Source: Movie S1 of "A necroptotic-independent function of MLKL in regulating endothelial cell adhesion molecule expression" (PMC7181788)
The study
The authors ask whether MLKL, a protein known for executing necroptotic cell death, has any role in endothelial cells during acute inflammation, using cultured human endothelial cells and mice with (Mlkl+/+) or without (Mlkl-/-) the gene.

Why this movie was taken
It is the intravital test in living, anaesthetised male mice. TNFα (100 ng) was injected into the abdominal skin on one side and saline on the other; about 4 h later postcapillary venules (30–70 µm wide, steady flow) at the injection sites were filmed by confocal microscopy in a skin flap. Four rows, top to bottom: Mlkl+/+ saline, Mlkl+/+ TNFα, Mlkl-/- saline, Mlkl-/- TNFα. Left column, green: FITC-dextran, showing the vessel. Right column, red: rhodamine-6G, labelling leukocytes, same field. Recorded at 4 frames per second for 20 s; the printed clock runs from 0 to about 20 s (its last field appears to count video frames). Scale bar 100 µm.

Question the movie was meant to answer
How do leukocytes behave in the venules of each genotype, with saline or TNFα, and how many stay attached to the vessel wall?

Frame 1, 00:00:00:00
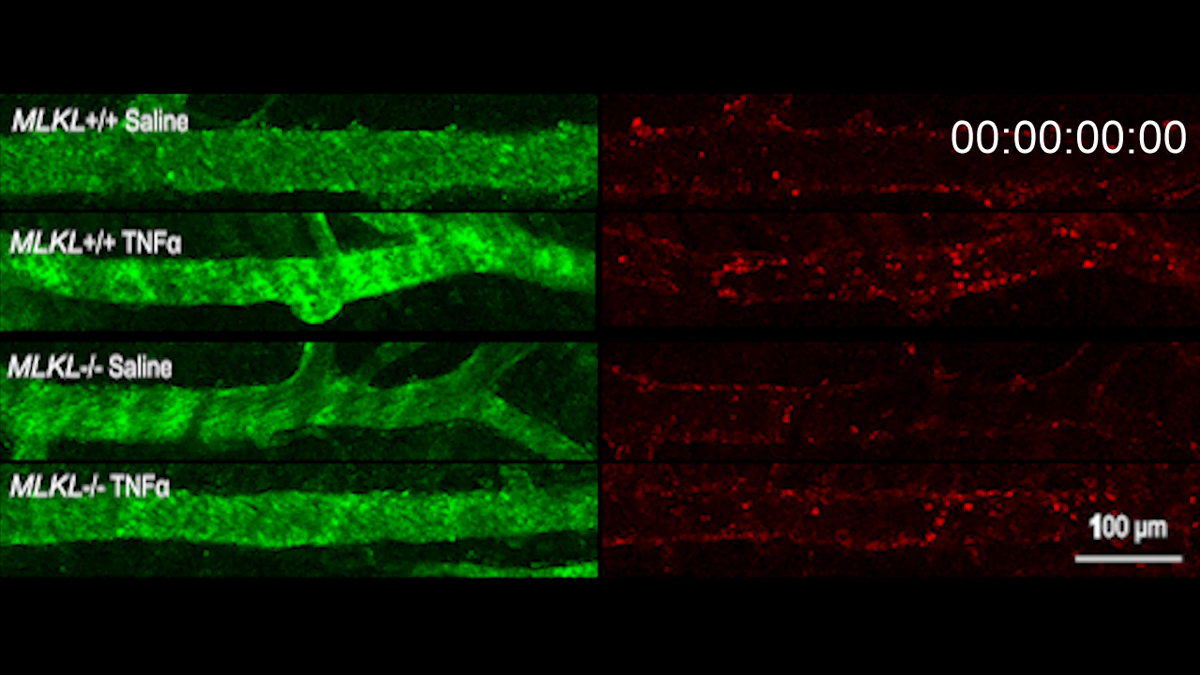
Postcapillary venules are where skin recruits leukocytes from blood. Their endothelium is normally nearly non-adhesive, but TNFα acts through TNFR1 and NF-κB to make it display E-selectin, which slows leukocytes into rolling, and ICAM-1 and VCAM-1, which bind activated leukocyte integrins and arrest them. About 4 h is long enough for these proteins to be made. The experiment asks whether this response needs MLKL; because the whole mouse lacks the gene, a defect could lie in endothelium or leukocytes.

All four venules are perfused: FITC-dextran fills each lumen with little obvious signal outside, and its dark mottling is probably blood cells excluding the plasma dye. The Mlkl+/+ venule given TNFα already looks inflamed, with many rhodamine-6G-bright leukocytes clustered along it, including over the vessel face, where they may sit on the near or far wall. Its coarser dextran mottling may reflect these cells or slower flow. Both saline venules hold few bright cells, mostly small spots near the wall, some of which could be platelets or endothelium, which also take up rhodamine-6G. The Mlkl-/- TNFα venule looks intermediate, with scattered cells and one loose cluster. A single frame cannot separate arrested cells from rolling or passing ones; staying in place over the next seconds will.

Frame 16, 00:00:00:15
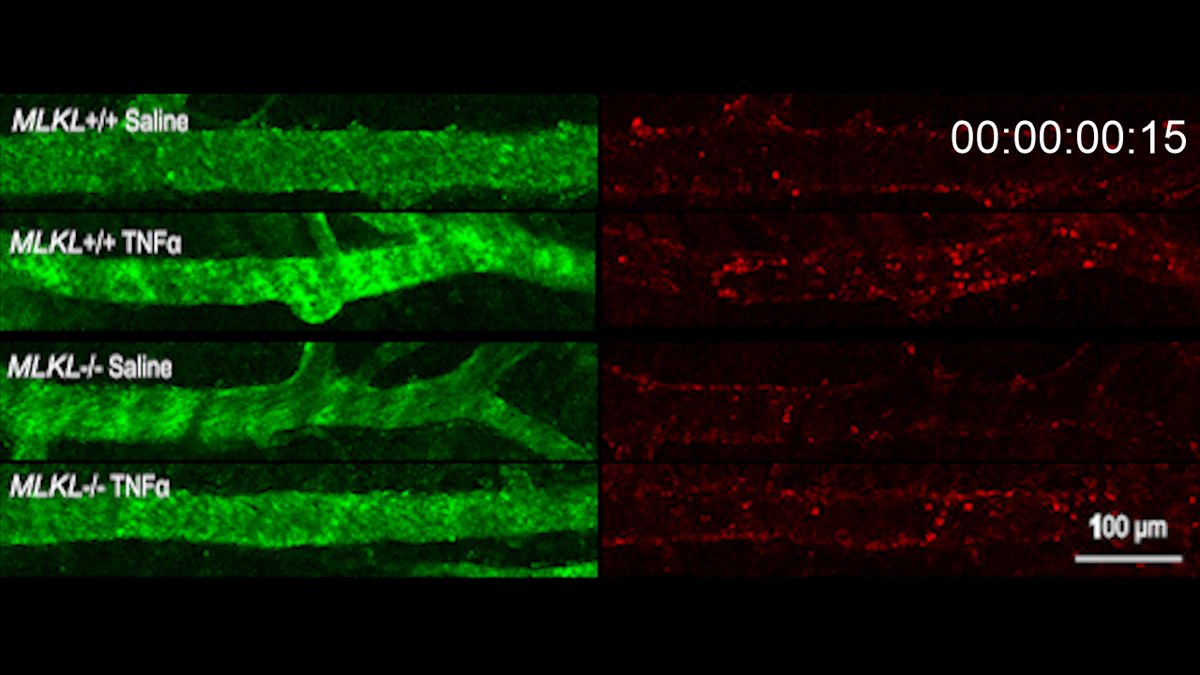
None of the four venules changes visibly over this interval, roughly half a second if the clock's last field counts video frames. The rhodamine-6G-bright cells keep their positions, including the clusters in the Mlkl+/+ TNFα venule and the looser group in the Mlkl-/- TNFα venule.

This is not yet evidence of arrest. The FITC-dextran mottling also keeps the same pattern, yet in perfused venules blood typically moves hundreds of micrometres per second, so blood cells excluding the dye should have been replaced by others. Most likely the same exposure is being repeated, since recording was at only 4 frames per second; stalled flow in all four vessels is far less plausible.

Even truly separate exposures would be too close together: in other TNFα-treated venules, E-selectin supports rolling at only a few micrometres per second, less than a cell diameter here. Integrin-mediated arrest therefore has to be judged over many seconds.

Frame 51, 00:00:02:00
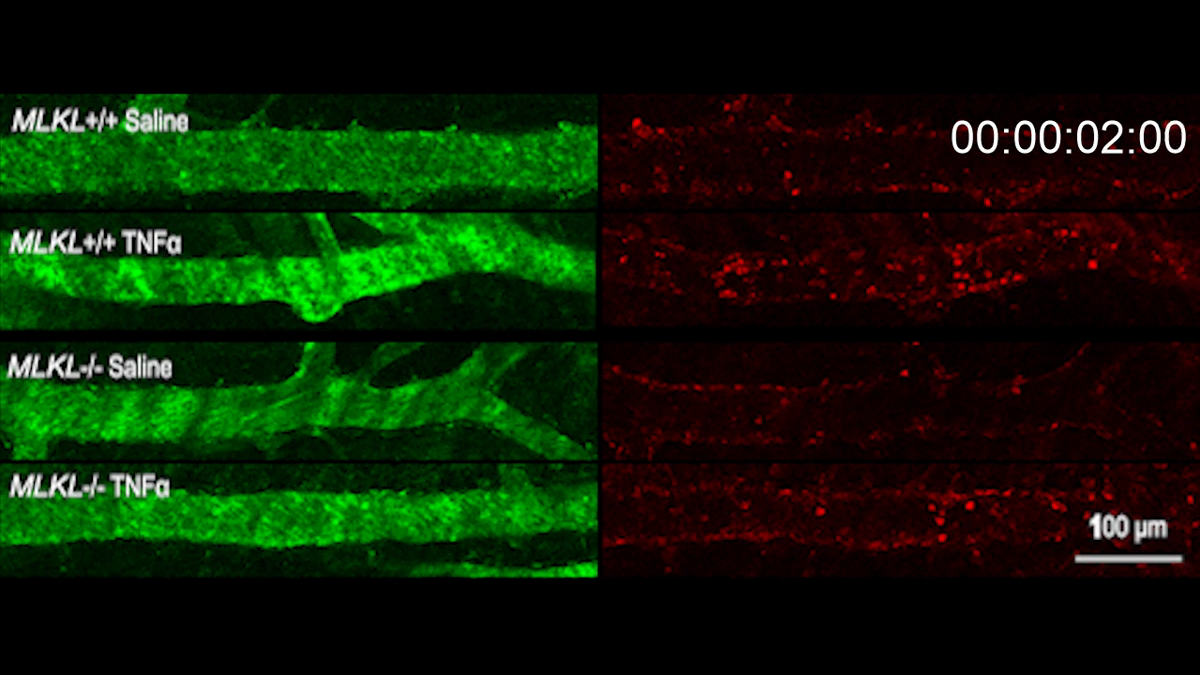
Blood keeps flowing through all four venules while many leukocytes stay at the wall. The fine FITC-dextran mottling now rearranges between exposures, as expected when red cells are replaced, so the earlier stillness was most likely a repeated exposure and not stopped flow. In the Mlkl+/+ TNFα venule, the broad bright and dark patches persist while this fine grain changes, so they probably owe more to overlying tissue or fixed cells than to slow flow, as I had suggested.

Against this flow, most cells in both Mlkl+/+ TNFα clusters hold position for about 1.4 s, which rules out free passage and suggests binding to endothelium, by integrins or slow selectin rolling. An isolated bright cell at the inner wall of the bend, present since the start, creeps about 4–5 µm the way of the flow, so it is held but not arrested. The Mlkl-/- TNFα venule also keeps its smaller group, so binding is not abolished, although several of its cells creep a few micrometres.

In the Mlkl-/- saline venule, the bright cell in the lumen rolls nearly 30 µm downstream, away from the branch junctions, at roughly 15–20 µm/s. That is far slower than blood, so it is touching the wall and rolling, while the spots lining the wall stay put.

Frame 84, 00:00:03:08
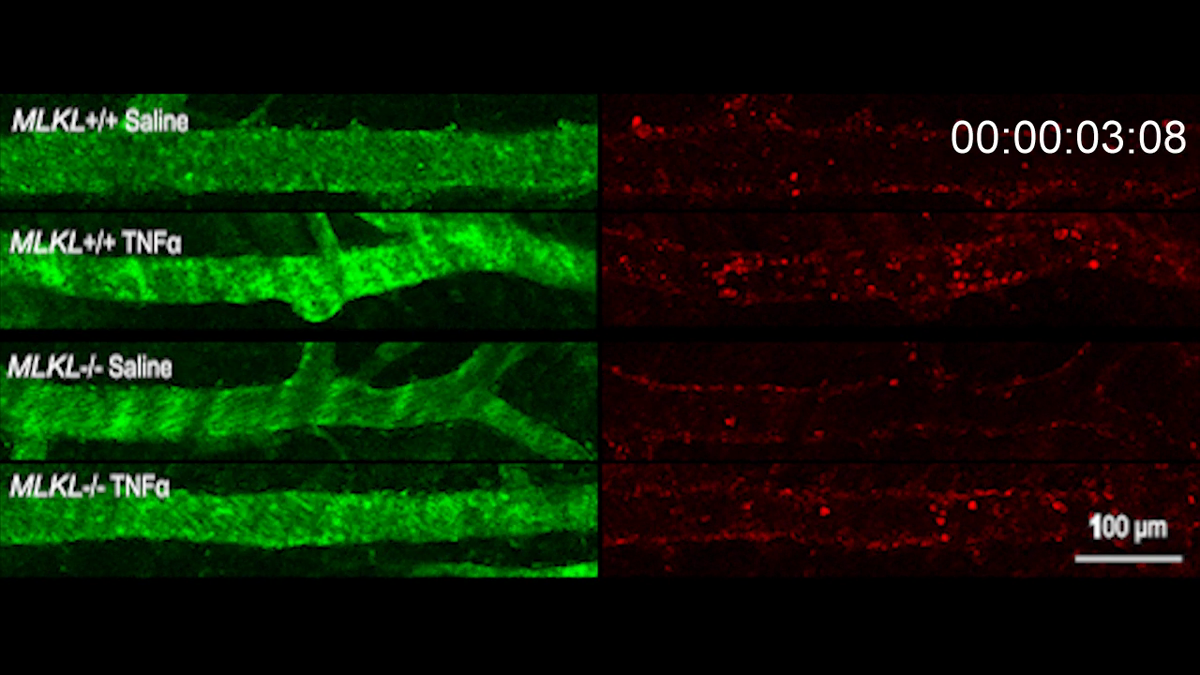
Leukocytes are rolling even without TNFα. In the Mlkl-/- saline venule, the cell in the lumen travels almost 30 µm downstream in a second, while another creeps about 10 µm along a side branch toward the main vessel, with a third appearing behind it. In the Mlkl+/+ saline venule, one cell edges about 5 µm nearer a stationary neighbour, so tissue drift cannot explain its movement. These speeds fit selectin bonds breaking and re-forming. Skin venules in other mouse studies roll leukocytes constitutively through P- and E-selectin, and preparing the flap may add P-selectin. Loss of MLKL evidently does not abolish rolling.

In the Mlkl+/+ TNFα venule, both clusters persist, and small cells come and go near the isolated cell at the bend, which itself advances only about a micrometre. The Mlkl-/- TNFα group also holds, though three of its cells creep by about 3 µm while one does not move at all. About 3 s of near-immobility increasingly favours integrin-mediated arrest for the stationary cells, but cannot yet exclude very slow rolling.

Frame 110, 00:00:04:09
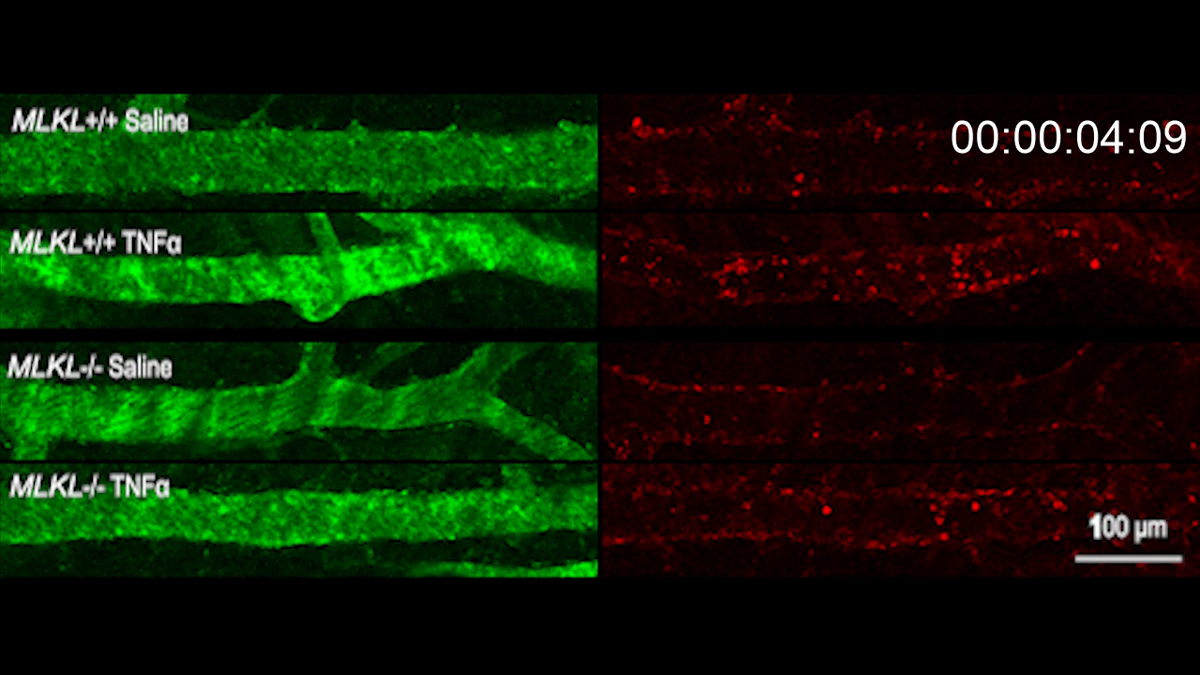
Flow keeps delivering leukocytes, but how firmly they are held now separates the venules. In the Mlkl-/- saline venule, the cell in the lumen travels a further 20 µm or so downstream in about a second. The leading cell at the side branch rounds its mouth and rolls about 10 µm on along the vessel wall, with the second close behind, still near the mouth and fainter. This fits selectin rolling: bonds formed under flow break quickly, so without strong integrin activation a cell keeps moving. The Mlkl+/+ saline cell creeps about 6 µm and draws level with its stationary neighbour.

In the Mlkl+/+ TNFα venule, both clusters and the isolated bright cell move by a micrometre or less, while that cell's recent companions fade, so probably only some contacts become arrest. Fewer cells hold in the Mlkl-/- TNFα venule; two shift 2–3 µm while a neighbour does not, suggesting very slow rolling.

The broad dextran patches in the Mlkl+/+ TNFα venule still keep their places while the fine grain between them is renewed, which again points to fixed structures over the vessel, not slow or aggregated blood.

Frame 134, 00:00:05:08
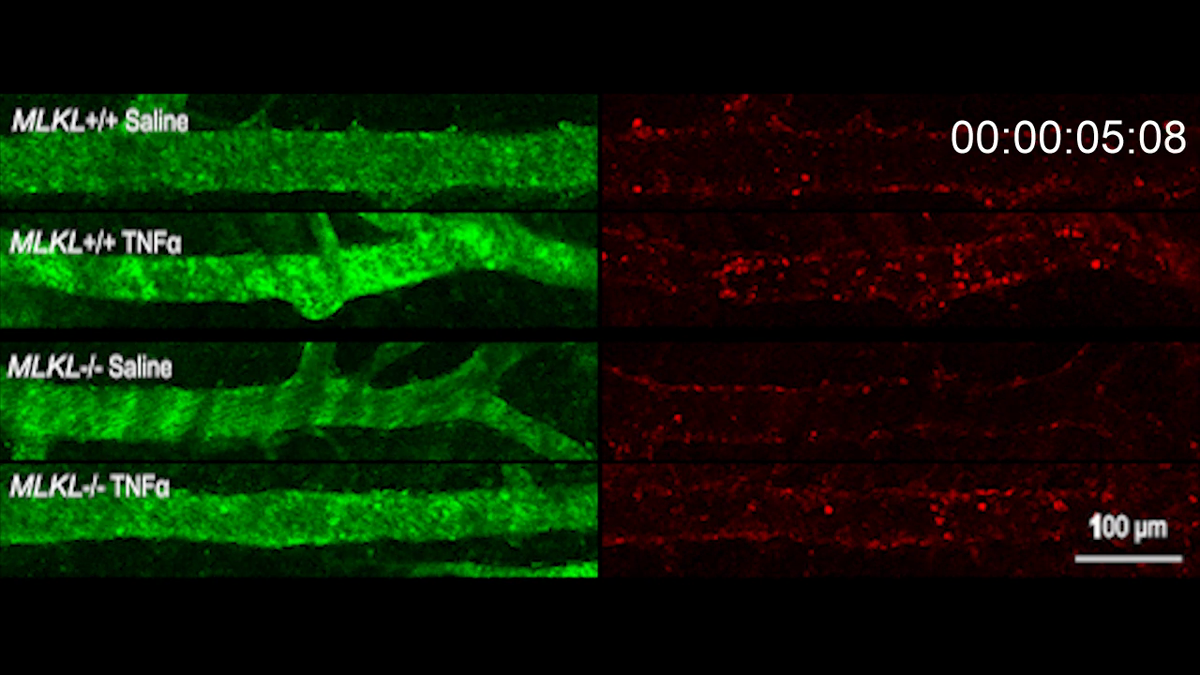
The cell-by-cell comparison now separates rolling from arrest inside a single vessel. In the Mlkl-/- TNFα venule, one cell creeps steadily by about 6 µm in a second, strengthening my reading of slow rolling, while a bright neighbour tens of micrometres away scarcely moves. Over the roughly 5 s filmed so far, rolling at that speed would carry a cell about 30 µm. The cells still holding their places, including most in both Mlkl+/+ TNFα clusters, are therefore probably arrested, presumably by activated integrins on ICAM-1 or VCAM-1. Arrest is not absent without MLKL, but fewer cells show it in this one venule.

In the Mlkl-/- saline venule, a faint cell travels over 20 µm away from the branch junctions, consistent with fast selectin rolling downstream. The Mlkl+/+ saline cell creeps about 5 µm past its stationary neighbour. Small cells brighten again near the isolated Mlkl+/+ TNFα cell, so focus may explain some earlier disappearances I read as failed arrest.

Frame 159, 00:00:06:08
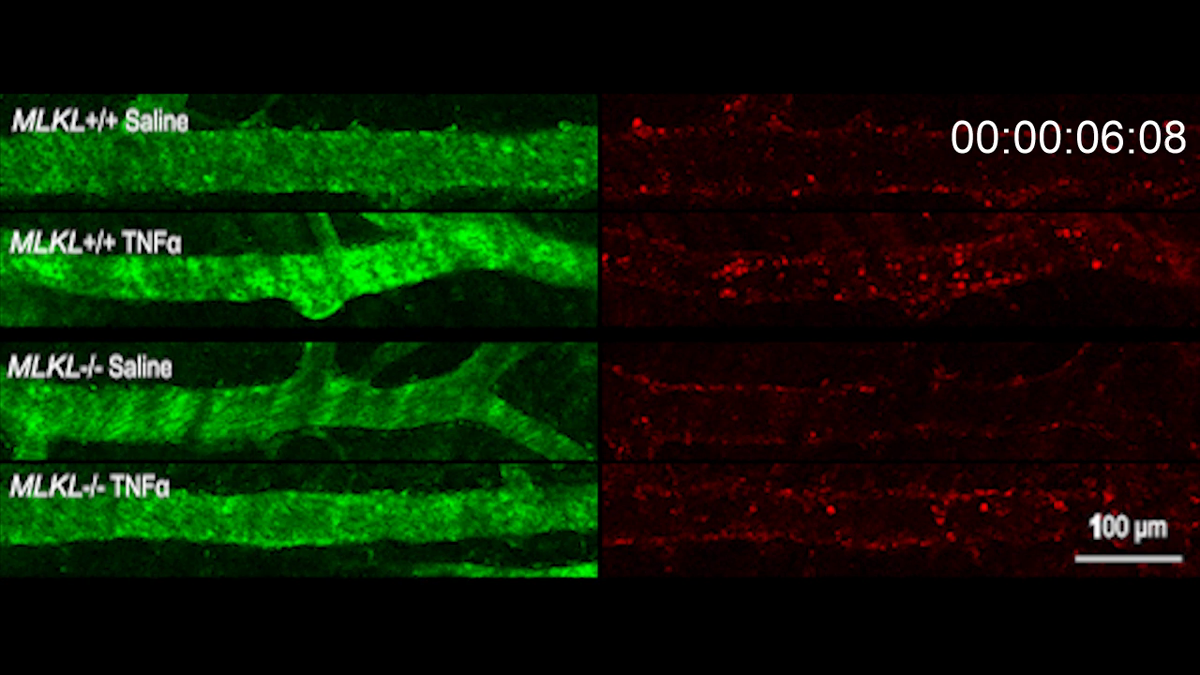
Leukocytes in both saline venules keep rolling while TNFα-exposed endothelium holds most of its cells. In the Mlkl+/+ saline venule, beside the stationary cell near the lower wall, the moving neighbour advances roughly another 5 µm in a second, and two cells elsewhere along the vessel move a similar distance in the same direction. Several cells sharing a direction while another stays still argues for flow-driven selectin rolling, not tissue drift.

In the Mlkl-/- saline venule, the travelling cell rolls a further 30 µm or so downstream and remains visible. The two cells that came out of the side branch now lie close together on the vessel wall, the leading one moving only about 4 µm, as if its bonds were briefly holding longer.

In the Mlkl+/+ TNFα venule, both clusters and the isolated bright cell remain in place as the fine FITC-dextran mottling is replaced around them. Holding against flow for 6 s further favours integrin-mediated arrest for the cluster cells. In the Mlkl-/- TNFα venule, two bright cells move about 2 µm onward while another stays exactly where it was, which fits very slow rolling beside arrest; several neighbours dim and may have detached or left focus. Dextran shows no obvious new leakage from any venule.

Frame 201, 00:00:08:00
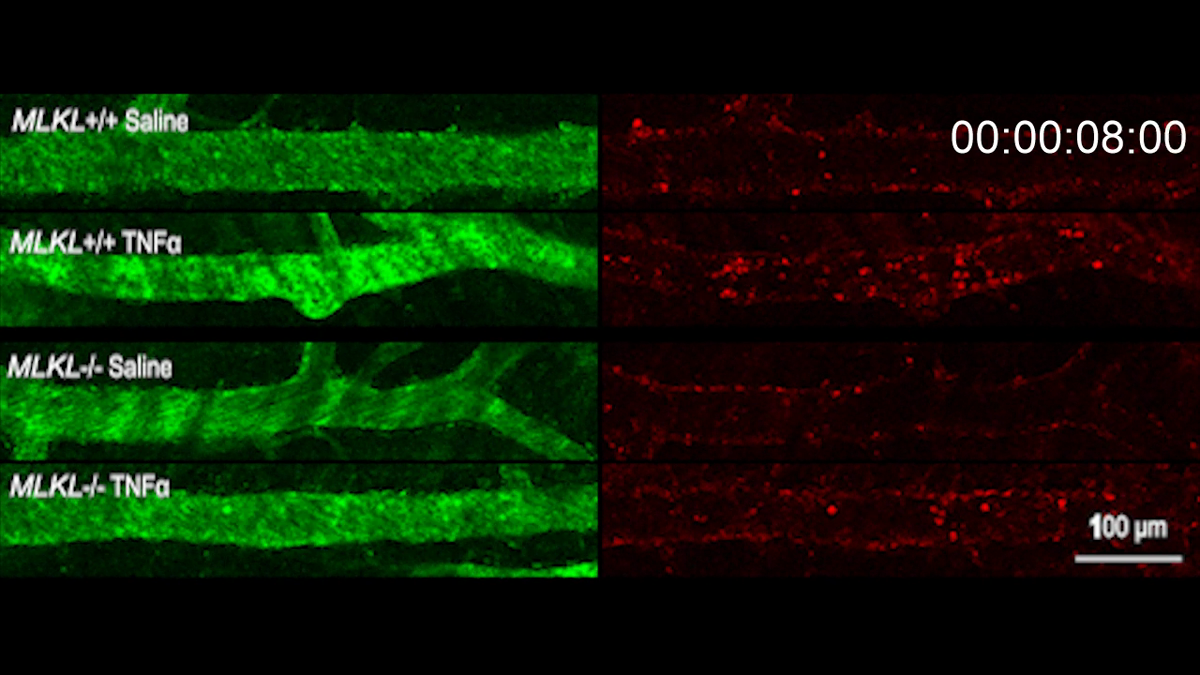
Without MLKL, TNFα-recruited leukocytes are held in two ways. In the Mlkl-/- TNFα venule, the two brightest isolated cells move by no more than about 1 µm over the 1.7 s interval, but each has crept about 15 µm since the start, so this is probably a pause in slow rolling. A third cell between them has not moved at all in 8 s, which fits integrin-mediated arrest. Smaller cells nearby brighten or dim, so they cannot be classed as caught or lost.

In the Mlkl+/+ TNFα venule, both larger clusters still hold while fine dextran grain is repeatedly replaced around them; many of their cells have stayed within a micrometre or so. The isolated cell at the bend has crept about 10 µm in the same time. The difference between genotypes lies so far more in how many cells are held than in whether arrest can occur.

In the Mlkl+/+ saline venule, two cells near the lower wall roll on the same way, by roughly 16 and 20 µm, while other wall spots stay put, again fitting selectin rolling. Another bright cell appears in the lumen by the end. In the Mlkl-/- saline venule, one cell beside the upper wall slows to about 5 µm over the interval while its companion rolls about 25–30 µm onward, and a further cell enters from the side branch. Capture there is transient.

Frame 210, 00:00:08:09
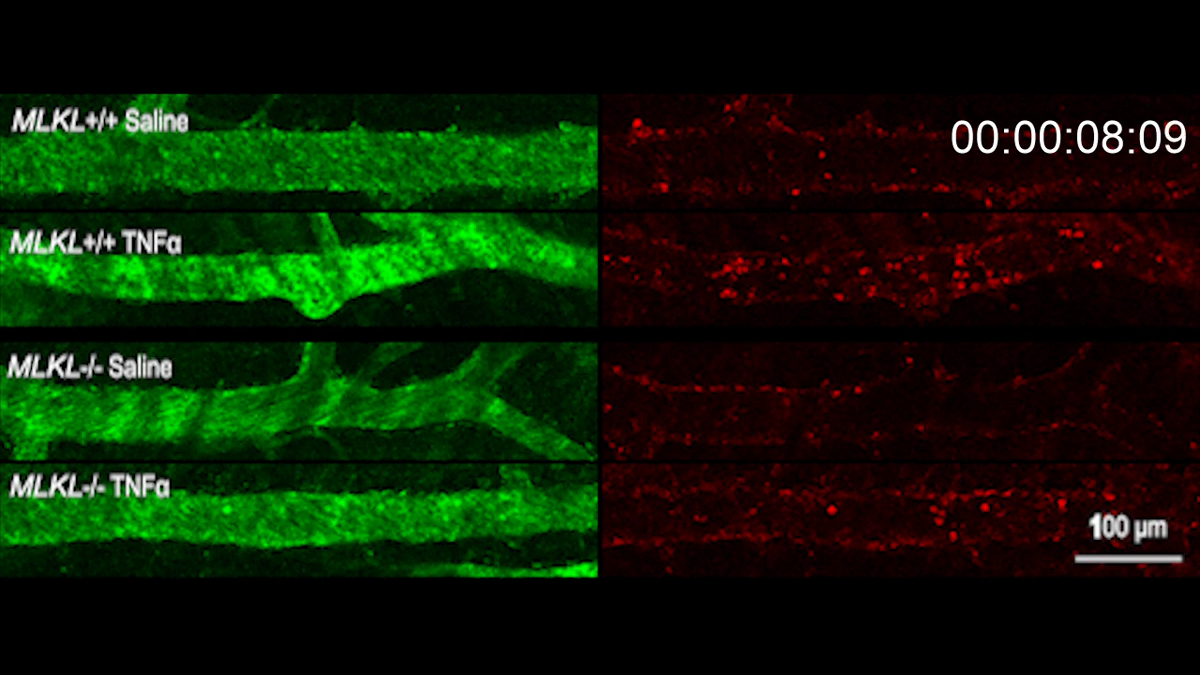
None of the four venules changes visibly over this interval, about 0.36 s if the clock's last field counts 25 video frames per second. Every leukocyte keeps its place, including those that were creeping in the Mlkl+/+ saline venule, and the fine FITC-dextran mottling is also unaltered. Because flowing red cells should have rearranged that mottling, this is most likely the same exposure held on screen, not a pause in flow or sudden arrest of rolling cells. The stillness of the TNFα-treated clusters therefore adds no evidence for integrin-mediated arrest, and the genotype comparison stands as before.

One caution follows for my earlier speeds: at 4 frames per second a new exposure was due within 0.25 s, so the movie probably updates less often than it was recorded. The rolling speeds I estimated over about a second are therefore only approximate, while displacements and holding over many seconds remain more reliable.

